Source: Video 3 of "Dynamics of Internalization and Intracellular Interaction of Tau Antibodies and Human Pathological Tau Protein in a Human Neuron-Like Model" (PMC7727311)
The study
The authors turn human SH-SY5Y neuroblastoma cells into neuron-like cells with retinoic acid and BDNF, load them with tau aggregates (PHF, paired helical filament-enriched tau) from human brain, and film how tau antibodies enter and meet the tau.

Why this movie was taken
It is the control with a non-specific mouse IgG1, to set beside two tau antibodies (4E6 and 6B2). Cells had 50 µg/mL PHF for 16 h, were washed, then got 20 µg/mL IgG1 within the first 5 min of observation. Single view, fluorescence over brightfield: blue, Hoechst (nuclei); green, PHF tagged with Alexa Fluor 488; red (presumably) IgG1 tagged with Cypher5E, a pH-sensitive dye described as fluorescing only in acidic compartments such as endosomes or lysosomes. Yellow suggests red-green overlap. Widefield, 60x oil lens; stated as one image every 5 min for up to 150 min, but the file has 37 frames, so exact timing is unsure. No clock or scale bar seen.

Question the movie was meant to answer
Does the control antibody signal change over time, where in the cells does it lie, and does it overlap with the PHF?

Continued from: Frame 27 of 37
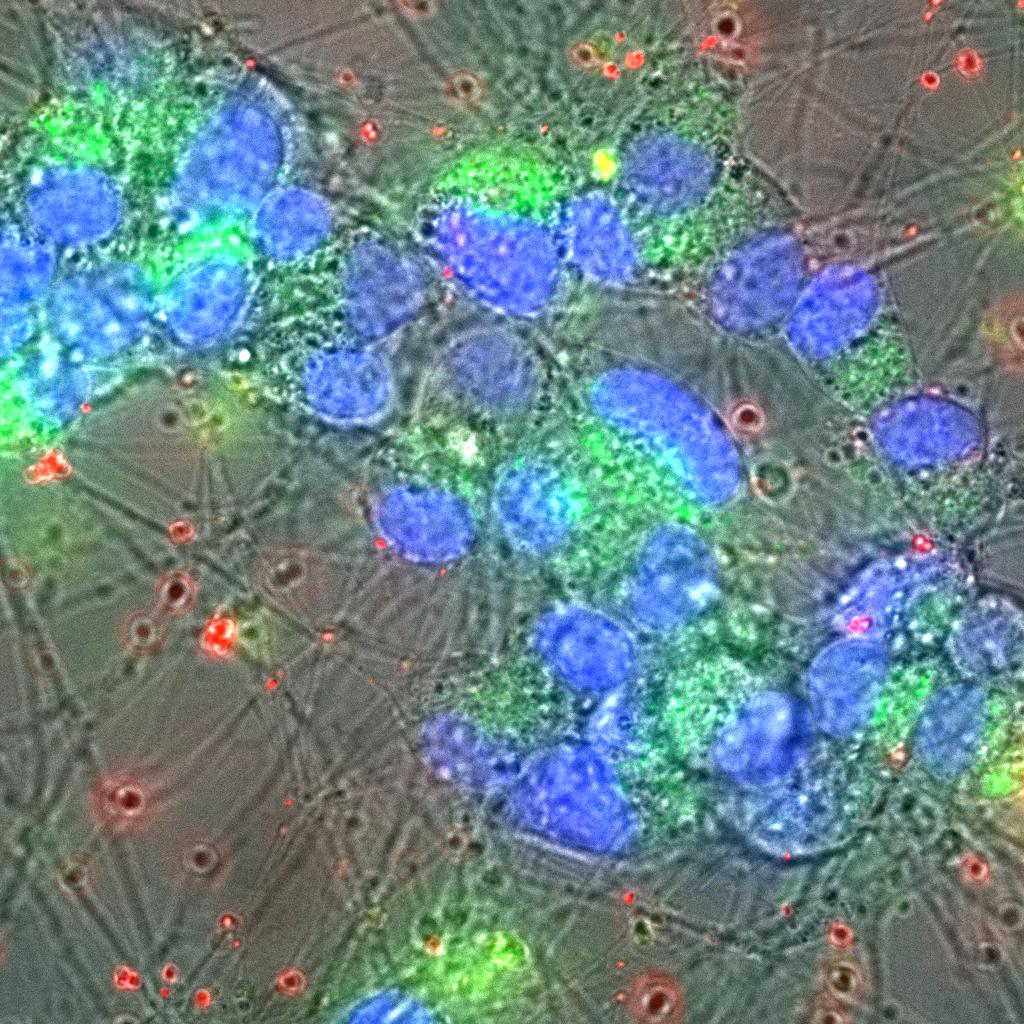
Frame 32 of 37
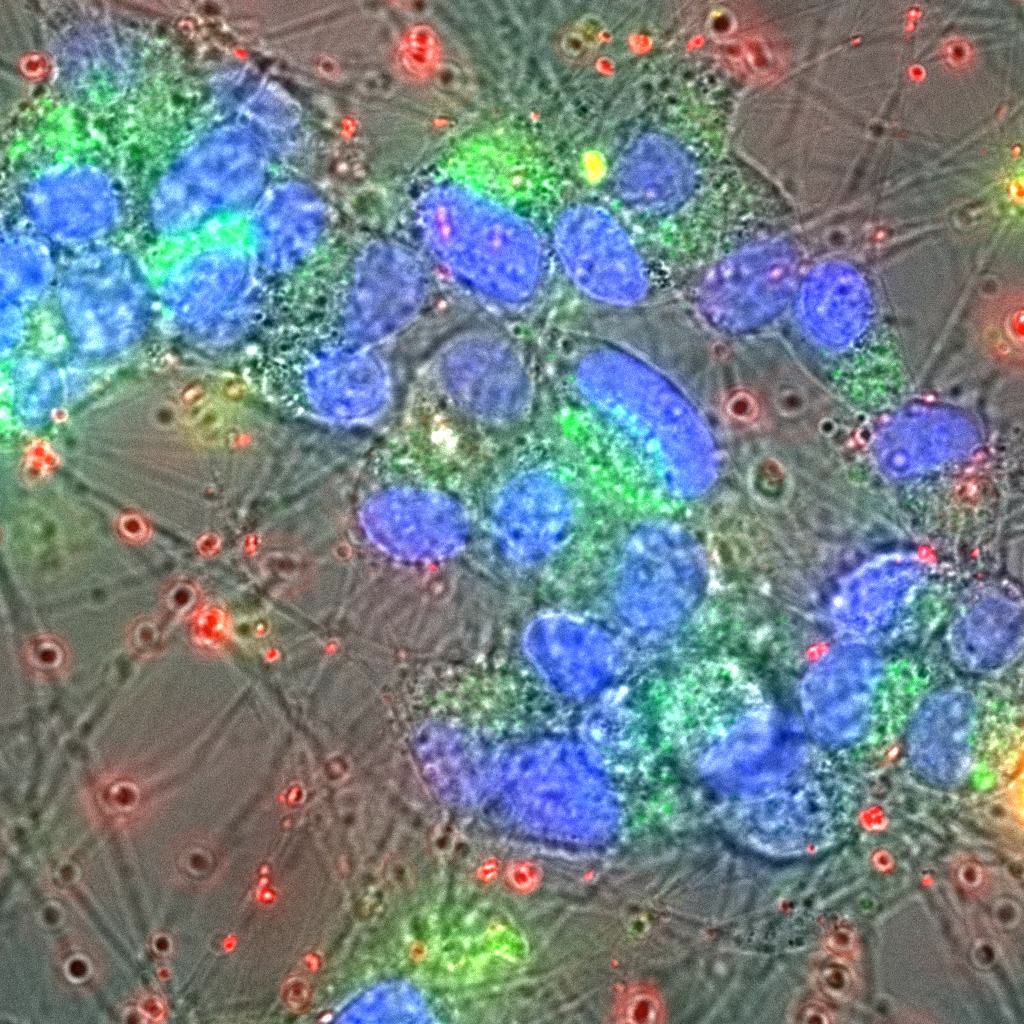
IgG1 is still reaching the cells slowly and patchily, while most tau stores stay free of it and the glow between cells deepens. Labelled particles outside increase again, from about fifty to about seventy, most sharply at the end. Cypher5E puncta line up more clearly over one end of the nucleus under the large PHF cap and increase in the granular cytoplasm below the last upper-row nucleus. These fit a small endolysosomal load, but not clear delivery into the PHF caps. In the right-hand group, a long-standing spot slides from between two nuclei back to the cell's outer margin, fastest at the end. That is where the particle first attached, so it was more likely carried on the moving cell surface than sealed in a vesicle, although transport of a vesicle is not excluded.

The strongest new overlap builds up steadily at that group's outer edge, where a PHF-bearing body gains intense Cypher5E signal. It is blurred and cut off by the field, so antibody-coated debris is as plausible as a tau-filled acidic compartment. The upper-row spot still overlaps PHF.

The cells keep remodelling: a tilted upper-row nucleus turns upright, and the long curved nucleus straightens as its PHF narrows into a band alongside, probably through cytoskeletal tension.

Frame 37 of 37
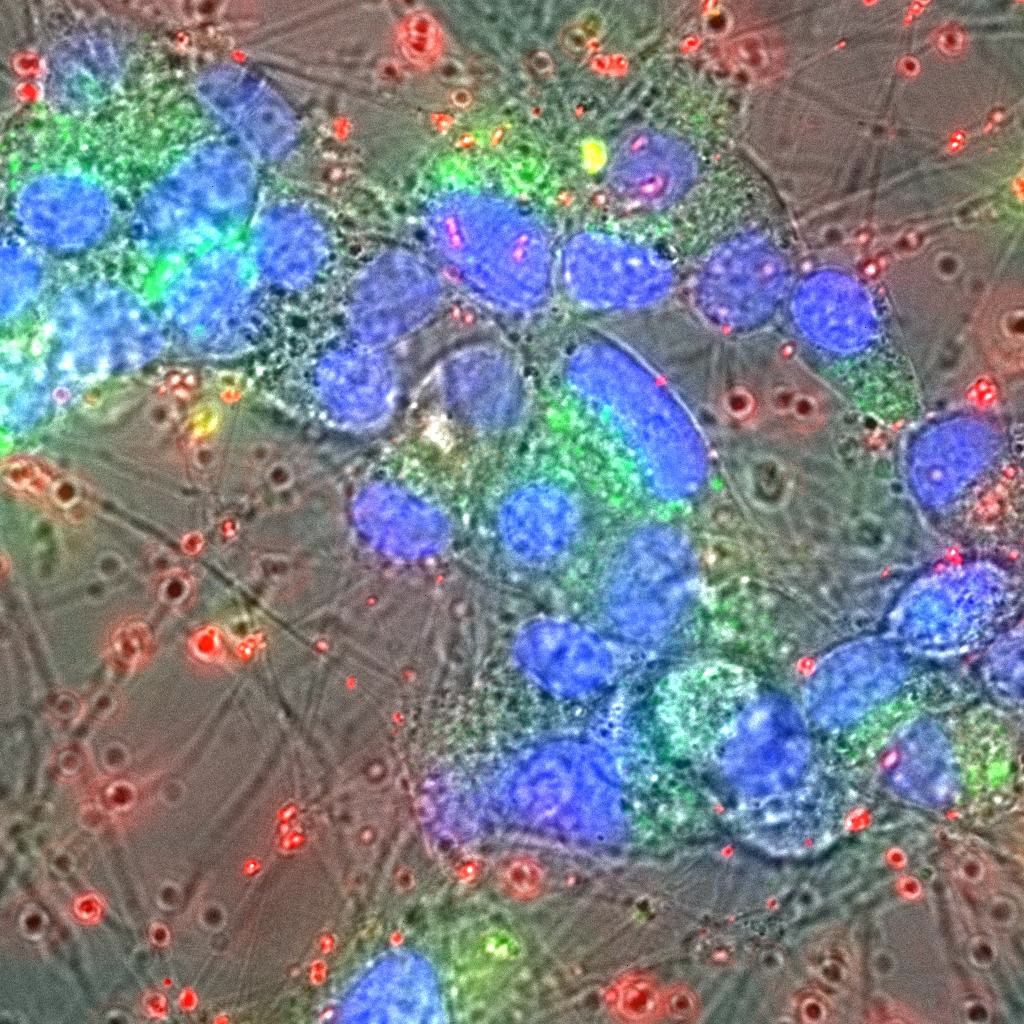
IgG1 ends the movie in contact with more cells, but still as sparse puncta largely separate from the tau stores. Elongated Cypher5E puncta emerge over the nucleus next to the long-lived PHF-overlapping spot, and a second cluster strengthens over the nucleus under the large PHF cap. That nucleus's puncta keep their places on it from frame to frame, unlike the loose particles outside, so they are probably bound to or inside the cell, lying above or below the nucleus. Late, low-level delivery to acidic vesicles would explain them, though surface attachment is not excluded. Granular cytoplasm beside the last upper-row nucleus also gains signal as that nucleus turns.

The large PHF cap loosens into patches, with Cypher5E spots along its margin but not throughout it. The dual-labelled body at the right-hand group's edge brightens for about two frames more, then leaves view almost completely between frames 35 and 36. So abrupt a loss suits a loose or moving body, and makes its overlap poor evidence for shared uptake. Two nuclei in that group swing flatter while the PHF between them is drawn into a narrow band, so the cells remain mobile. Overall, the control antibody signal rises chiefly on extracellular particles, now roughly a hundred, and in the glow between cells, with only scattered, unproven intracellular overlap with tau.

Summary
Neuron-like SH-SY5Y cells had already taken up human tau, holding PHF in granular stores beside their nuclei, probably crowded endolysosomes; in other neurons, tau aggregates reach LAMP1-positive vesicles [PMC8134070]. The movie asks how much a non-specific IgG1 follows by background endocytosis; Cypher5E should report its arrival in acidic compartments. Times assume 5 min per frame, but this gives about 180 min, beyond the stated 150.

Frame 1 shows different cells; the rest can be followed from frame 2. No IgG1 signal was evident through frame 9 (about 40 min). It appeared first at frame 10 (45 min), on a newly arrived clump among the neurites. Refractile particles at the margin of the right-hand group then brightened, and one PHF body in the upper row gained signal from about frame 16 (75 min). Extracellular particles multiplied from about ten at frame 17 to roughly a hundred at frame 37, and from about frame 22 the space between cells glowed too, while puncta at cell bodies rose slowly. Settling particles dominated the total. Meanwhile the cells migrated and turned their nuclei, and their PHF stores moved, loosened and looked weaker by the end.

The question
The movie answers partly. Control antibody signal clearly increases: none is evident in frame 5, a few spots in frame 17, many by frames 27 and 37. Most lies outside cell bodies, on particles over the neurite field; a minority forms puncta at or over nuclei and in nearby cytoplasm (frames 27–37). Overlap with PHF is limited. One compact PHF body in the upper row brightens gradually over frames 16–20 and stays dual-labelled to frame 37, but most PHF stores stay largely free of IgG1. A brighter overlap at the field edge disappears between frames 35 and 36. Widefield cannot separate a shared compartment from stacking or surface aggregates, so internalization and true co-localization remain unproven. Beside the 4E6 movie the contrast is large: there the signal spreads through the PHF stores of many cells, with far fewer loose particles, agreeing with earlier neuron work in which 4E6 co-localized with preloaded PHF [PMC5006503]. The 6B2 movie looks more like this one, with late particles, a late glow and little overlap. These are single fields with unknown display settings, so the comparison is qualitative.

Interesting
1. Labelled particles settle, enlarge and stick; one particle lands on a round PHF-bearing body (frame 20), and another brightens while still outside a cell margin (frames 13–17). The 6B2 movie shows particles and glow as well, so neither is peculiar to IgG1. The antibody may aggregate, or the medium may acidify. The rise is certain, its cause is not. Filming antibody in cell-free dishes at set pH, with medium pH monitored, would test this.

2. PHF stores look weaker and more dispersed between frames 5 and 37: the area above a fixed brightness falls by about two-thirds, while in the 6B2 movie it hardly changes. Degradation is possible, but bleaching, quenching, focus drift or spreading could explain it, and exposures may differ; confidence in degradation is low. Z-stacks, cells imaged only at the end, and tau immunoblots with and without bafilomycin would separate these.

3. Nuclei and PHF stores often turn together: the long curved nucleus swings about 30° between frames 5 and 8 and back by a similar angle between frames 22 and 37, with PHF on its concave side throughout. The centrosomal microtubule network may couple them, though whole-cell rotation could suffice. Coupled movement is fairly certain; mechanism is a guess. Imaging centrosomes and lysosomes, with mild nocodazole or dynein inhibition, would test it.

